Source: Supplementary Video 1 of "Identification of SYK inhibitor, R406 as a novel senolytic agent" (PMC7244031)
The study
The authors grow human diploid dermal fibroblasts until they stop dividing (replicative senescence) and test how senescent and non-senescent cells respond to kinase inhibitors, mainly R406 (a Syk inhibitor), with ABT263 (a Bcl-2 family inhibitor) as a comparison drug.

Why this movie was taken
To follow cell shape over time in senescent fibroblasts under drug treatment. The text cites it for both R406 and ABT263, but the caption and the first and last frames do not name the drug, so it is unsure whether this is one treatment or several clips played in sequence. Transmitted-light greyscale imaging, no fluorescent marker, one panel with black bars above and below. 10x objective; the methods give one image every 20 min for about 1.5 days. The printed clock runs from 00 to 1:23, probably days:hours (about 47 h). Scale bar 100 µm. Faint straight horizontal lines cross the field in both frames and are probably imaging artefacts.

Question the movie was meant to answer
Does the shape of senescent fibroblasts change during drug treatment, and if so how and when?

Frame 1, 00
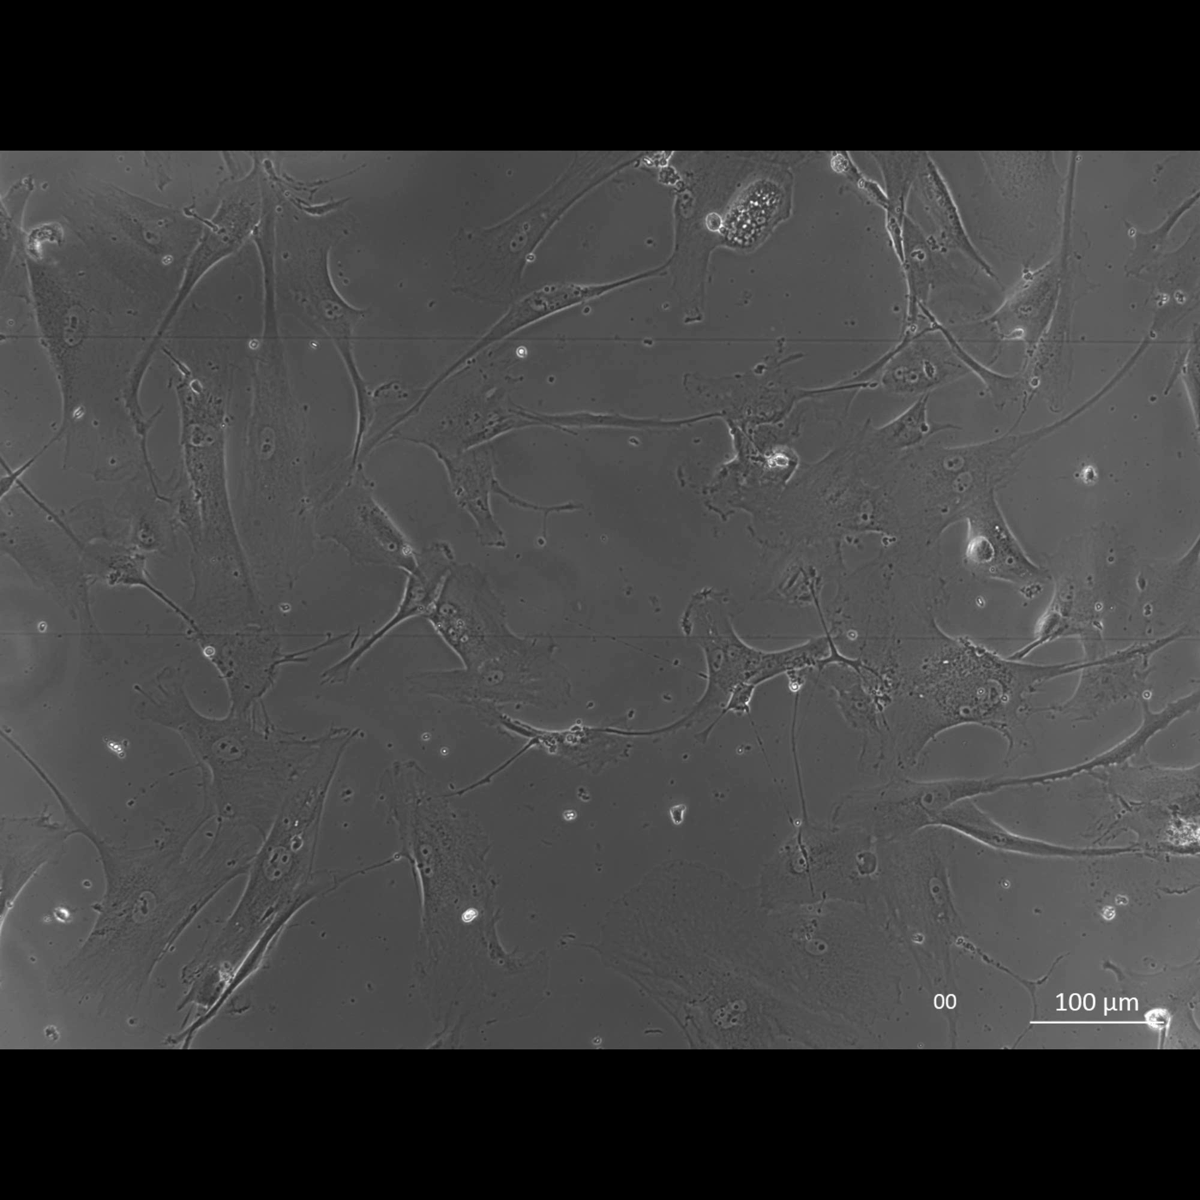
These are human dermal fibroblasts driven to replicative senescence. In such cells, telomere-linked damage signalling through p53/p21 and p16/Rb is known to hold the cell cycle shut while metabolism and secretion continue. Their flat shape depends on actin stress fibres pulling against integrin adhesions, and those adhesions also send survival signals through kinases such as FAK and Src. Senescent cells often lean on Bcl-2 family proteins as well to keep mitochondrial apoptosis in check. R406 blocks Syk and, at higher doses, other kinases, while ABT263 blocks Bcl-2 proteins directly; the drug here is not named. The experiment asks whether either kind of support fails, which could show as retraction, rounding, blebbing or detachment.

At clock 00 most cells are still attached and widely spread. Many exceed 100 µm, with lamellae so thin that they barely stand out, and oval nuclei with prominent nucleoli, as expected of senescent fibroblasts. Others are narrow, with long tapering processes, so the population is mixed. Faint striations in the broad cells are probably stress fibres. I see no clear mitotic figure, consistent with arrest, though one frame cannot prove it. A few cells already look stressed, including one packed with refractile vesicles, so some damage predates anything the drug does on film.

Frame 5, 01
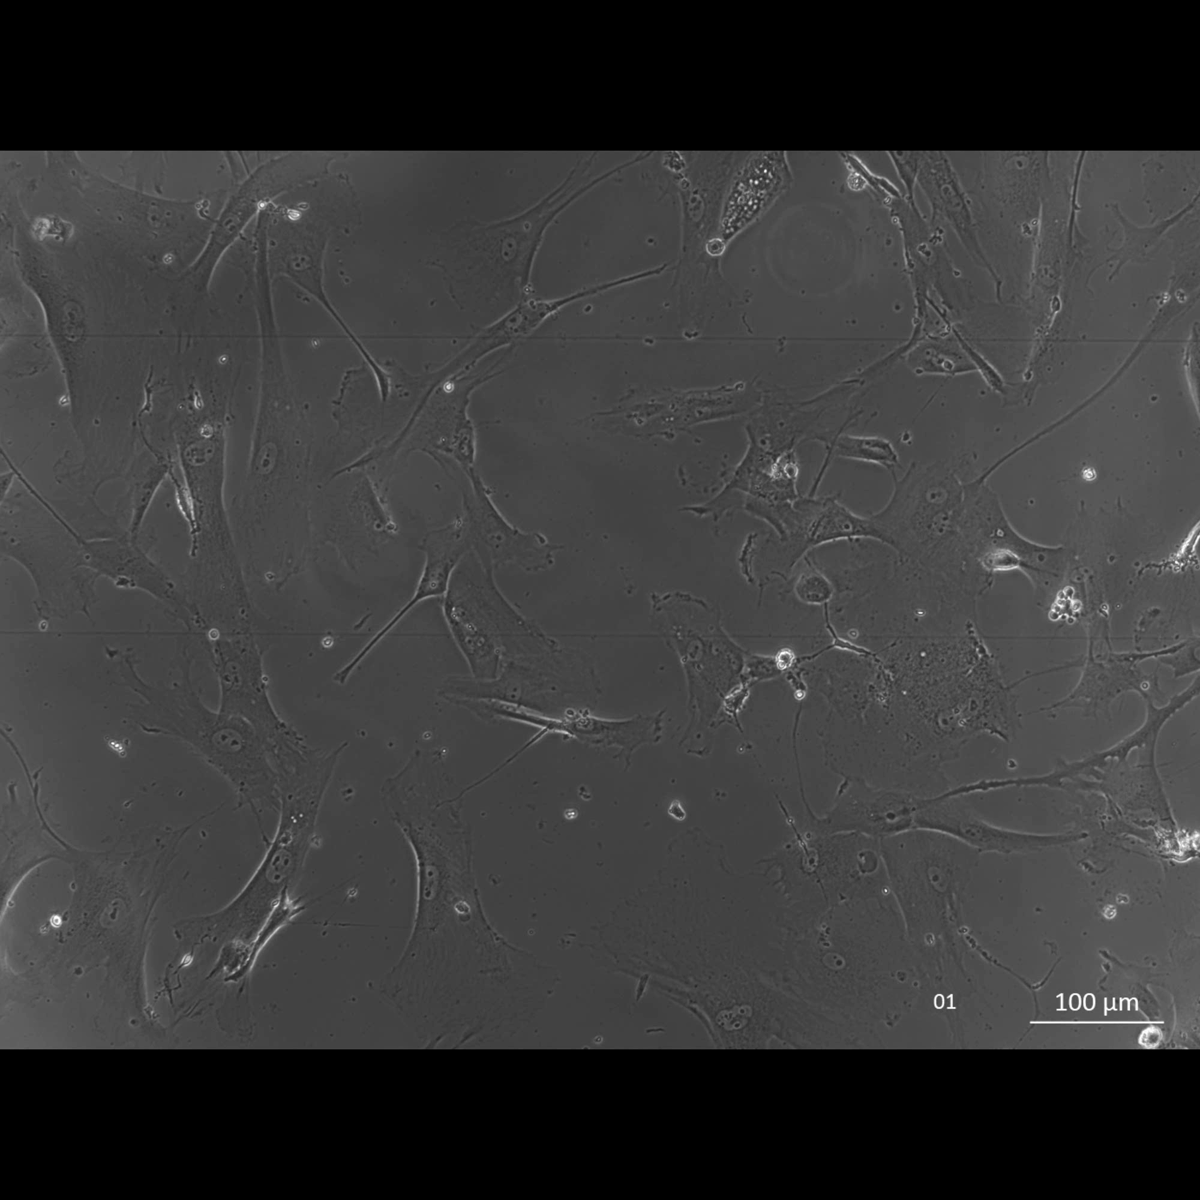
One fibroblast goes through what looks like apoptosis within about 80 minutes, while most of its neighbours stay attached. This cell, beside the broad granular one, draws in its tapering process over the first hour, rounds up and turns bright, then breaks into a cluster of refractile blebs in about 20 minutes. In apoptosis generally, caspases activate ROCK1, and the resulting myosin contraction drives blebbing; that is probably happening here, though no caspase marker confirms it. Mitotic rounding is unlikely, since no daughters form. A smaller loss occurs on the other side of the granular cell: at about 40 minutes a knobbly refractile body appears on a branched process and rounds off, either a small dying cell or a piece of one.

Other cells are remodelling rather than dying. A long process spanning the gap near the centre lets go and is pulled back, and the granular cell loses its long tapered extension while its body stays flat. Adhesions are therefore turning over against actomyosin tension, so these flat cells remain motile. Whether the drug weakens these adhesions is open: two losses this early, in a culture that already held stressed cells, could be background.

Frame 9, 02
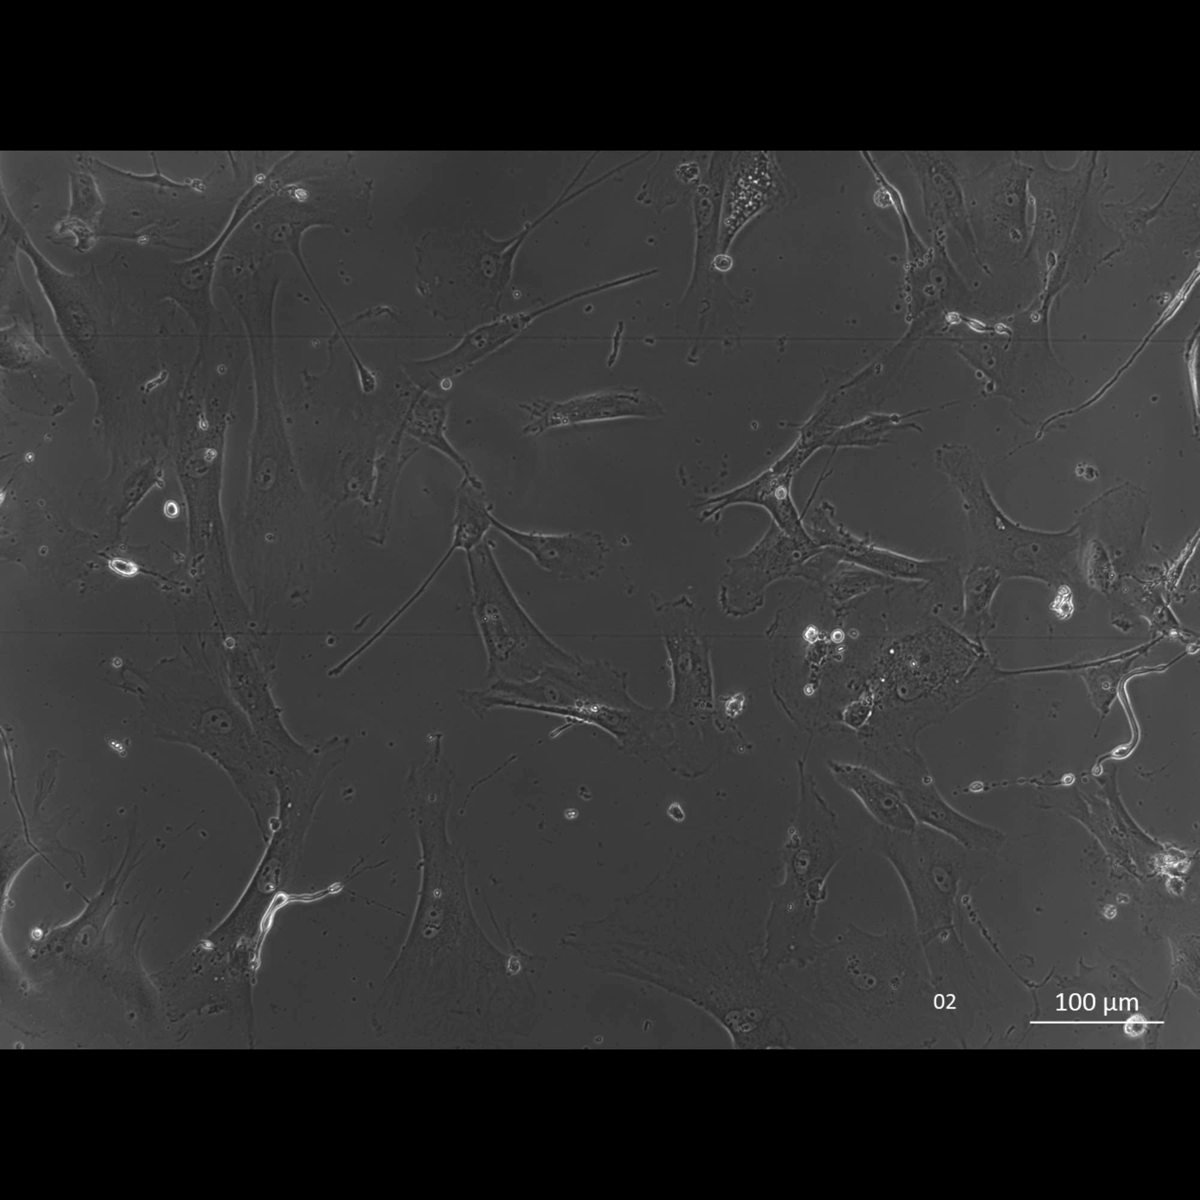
Several separate fibroblasts now lose their spread shape, so the earlier death looks less isolated. The clearest case is the long branched arm right of the granular cell: it turns abruptly into a narrow, refractile tube, then pinches into a row of beads that separate as its far end lets go. Beading like this is known when membrane tension outlasts actin support inside a process, but apoptotic fragmentation could look similar. Toward the left, a cell with a long extension contracts into a compact bright body, and the narrow cell at lower left collapses into a thin, branched, refractile form. Neither shows the clear bleb cluster seen earlier, so I would call them contracting or detaching rather than proven apoptotic.

Many neighbours stay flat. The fibroblast above the granular cell loses a long tether at upper right, then spreads a broad lamella, so adhesion can still be rebuilt. Collapse is therefore cell by cell, probably reflecting uneven survival thresholds, but without an untreated control I cannot assign it to the drug.

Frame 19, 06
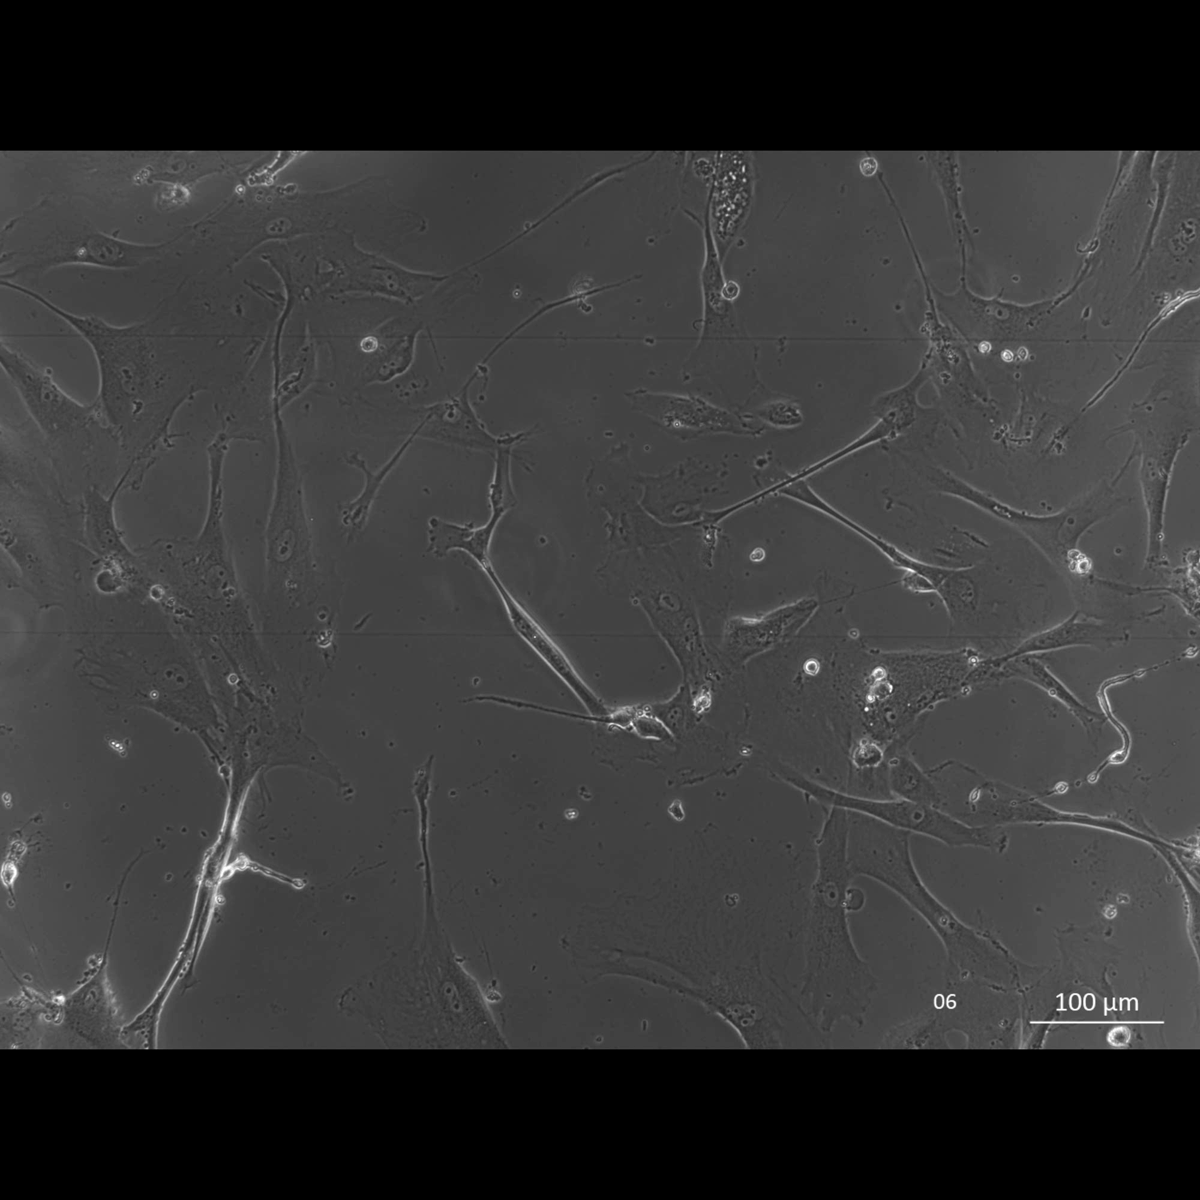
One small fibroblast appears to divide, so this culture is not completely arrested. It lies on the upper end of the long central fibroblast and has its own nucleus. It frees its long lower-left tail soon after clock 03, leaving a detached strip behind, and by 04 has pulled in its arms to become a smooth, bright sphere about 20 µm across. It lengthens 20 minutes later, then pinches into two bodies, with blebs at one outer pole. From 05 the two move apart along a thin bridge, and by 06 each has its own lamella. Rounding, elongation, cleavage and respreading in about two hours fit mitosis and cytokinesis, probably in a residual cycling cell, though I see no chromosomes. The long fibroblast beneath it narrows from a sheet to a taut spindle over the same hours and stays attached.

Elsewhere contraction dominates. The fibroblast beside the branched remnant at lower left narrows gradually, then becomes a taut, refractile cable between late 05 and 06, while the cell to its right thins one arm more slowly. Cells at centre-right also become more spindle-shaped. The remnant and the beaded tube persist for hours with little change, so their collapse is not being reversed. Drug-altered adhesion signalling could explain this shift, but so could ordinary motility; the upper-left sheets remain spread.

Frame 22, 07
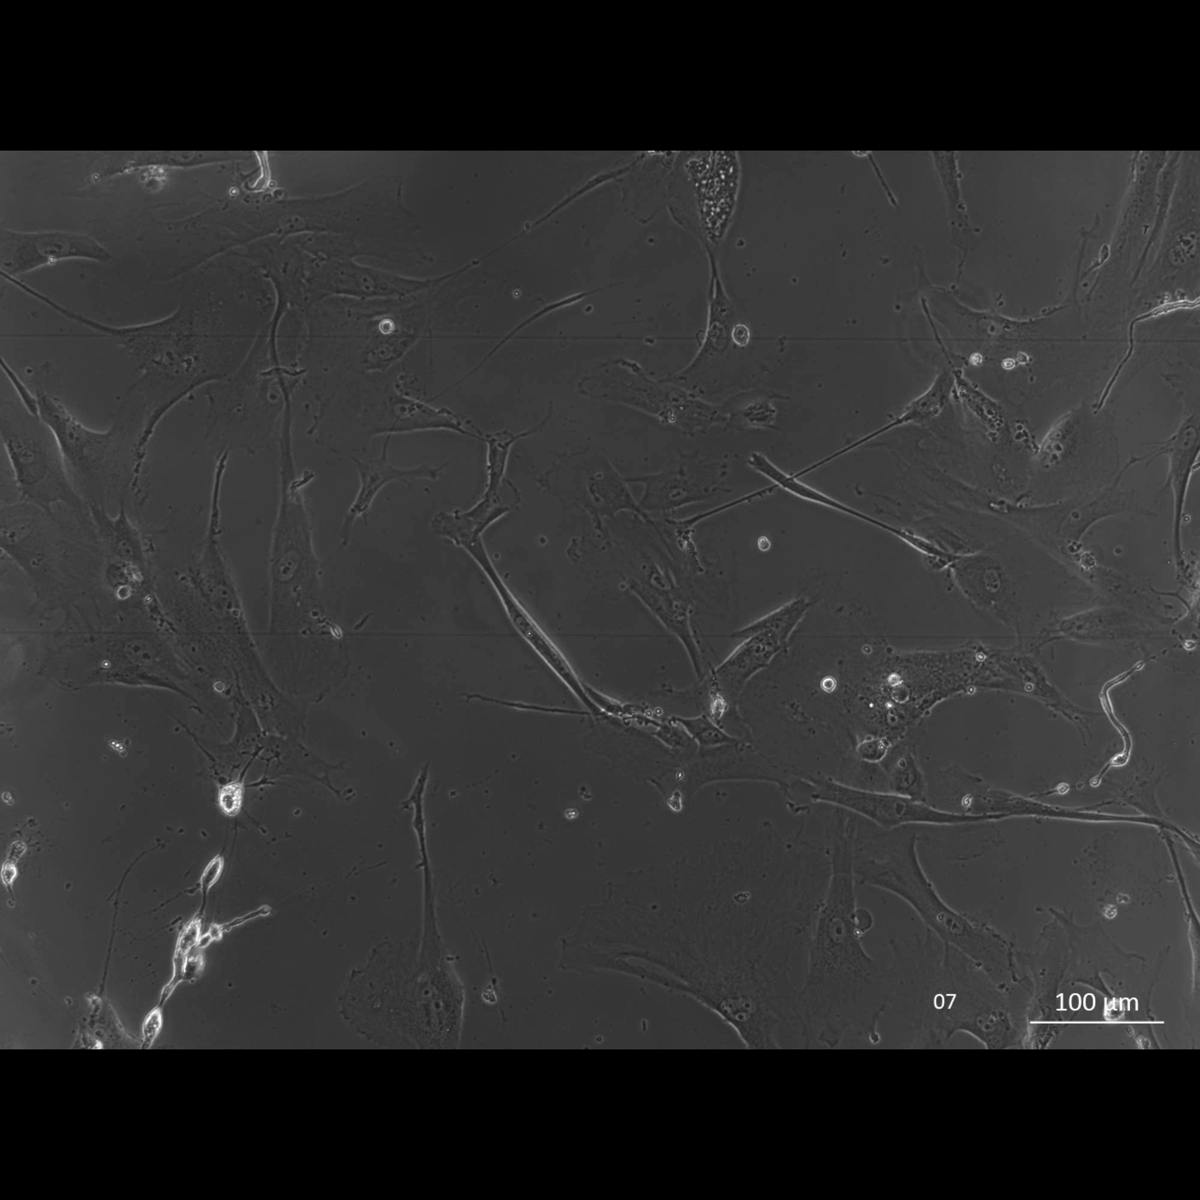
The cable-like fibroblast at lower left now fails, following the same route as the beaded tube at clock 02. Its two refractile margins first draw together as it thins, leaving fine retraction fibres along its flanks, as expected when a cell narrows inward while parts of its edge stay stuck to the dish. In the last imaging step, about 20 minutes, it breaks into refractile beads, with a rounded body left beside the spread sheet. So contraction is slow and rupture abrupt, probably because myosin tension persists until adhesion and cortical actin can no longer hold a cylinder. Apoptotic fragmentation remains possible.

The fibroblasts just above stay flat, so the failure does not spread by contact within this interval. At upper right, a cell loses its long tether and pulls it in. Conversely, a spindle-shaped cell at the right flattens again, so the narrowing I noted at centre-right was partly reversible. Cable formation may precede collapse, but does not guarantee it: the long central fibroblast remains taut and intact, and the two bodies from the apparent division stay spread above it.

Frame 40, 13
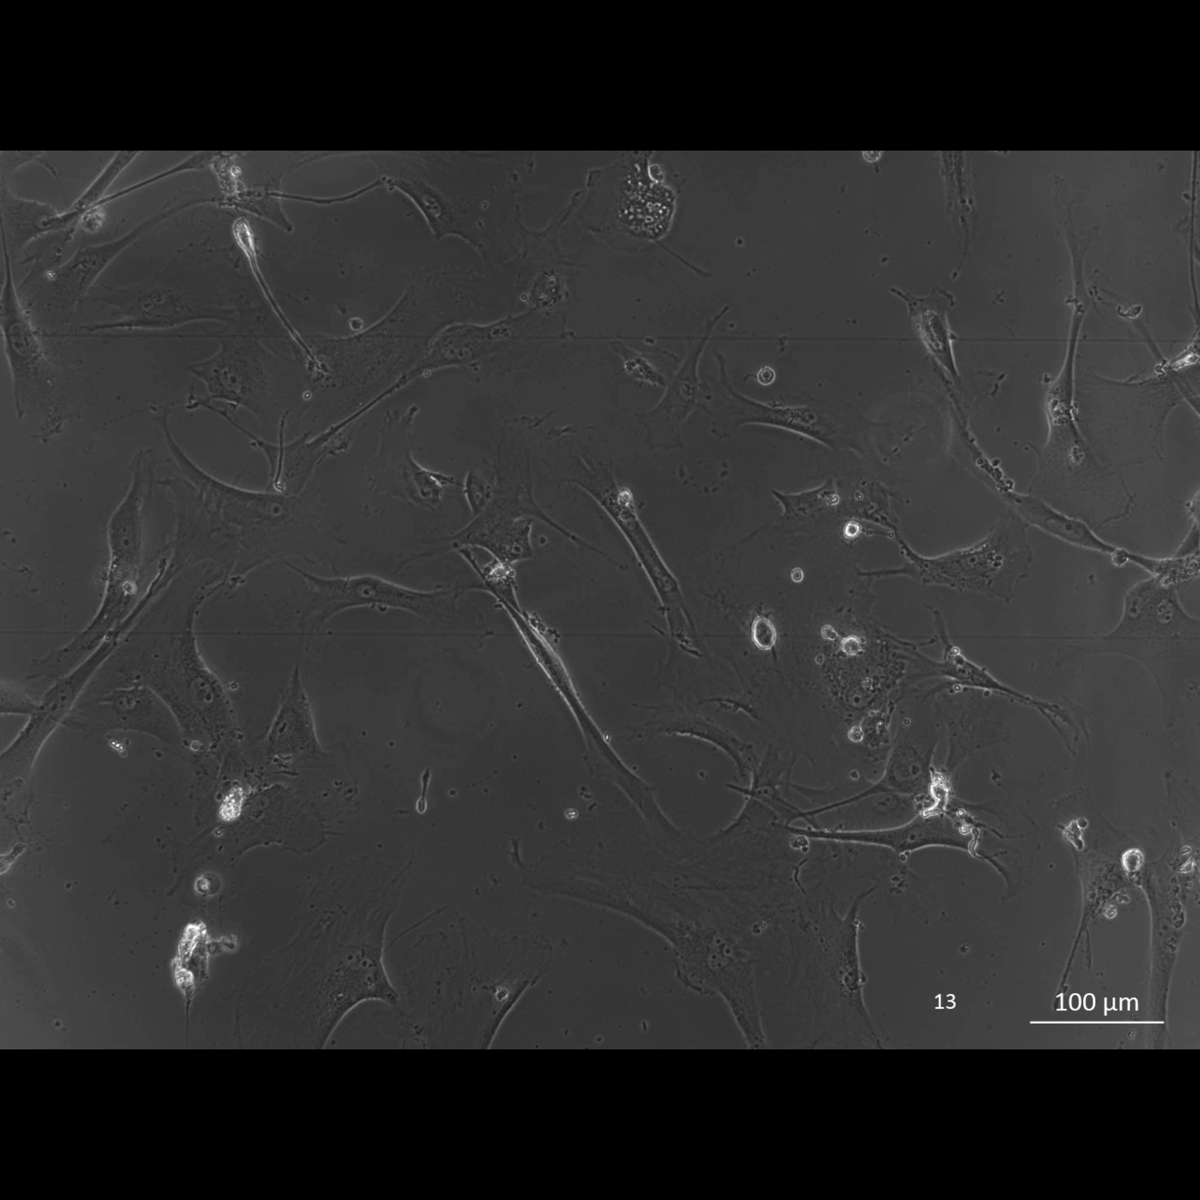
Collapse continues one cell at a time, while most survivors stay attached and move. The long taut pair of processes below the granular cell held until 08. By 09 a length of it had become a crumpled refractile mass, and by 10 this had shrunk to a compact body trailing beads. The flat fibroblast beside it keeps its nucleus and spread edge through 13, so the dying cell was probably lying along an intact one. The older beaded tube finally breaks free around 10, suggesting its last adhesions outlasted its collapse by hours.

A slower route appears left of the granular cell, where a small flat body turns oval by 11 and bright by 13 without obvious blebbing: detachment or early death. The granular cell thins too, and its right-hand arm now looks like a separate spindle-shaped cell. The vesicle-packed cell loses its long process and rounds up but stays attached.

The central cable is still taut after six more hours and spreads at its lower end, strengthening the view that contraction alone is not lethal.

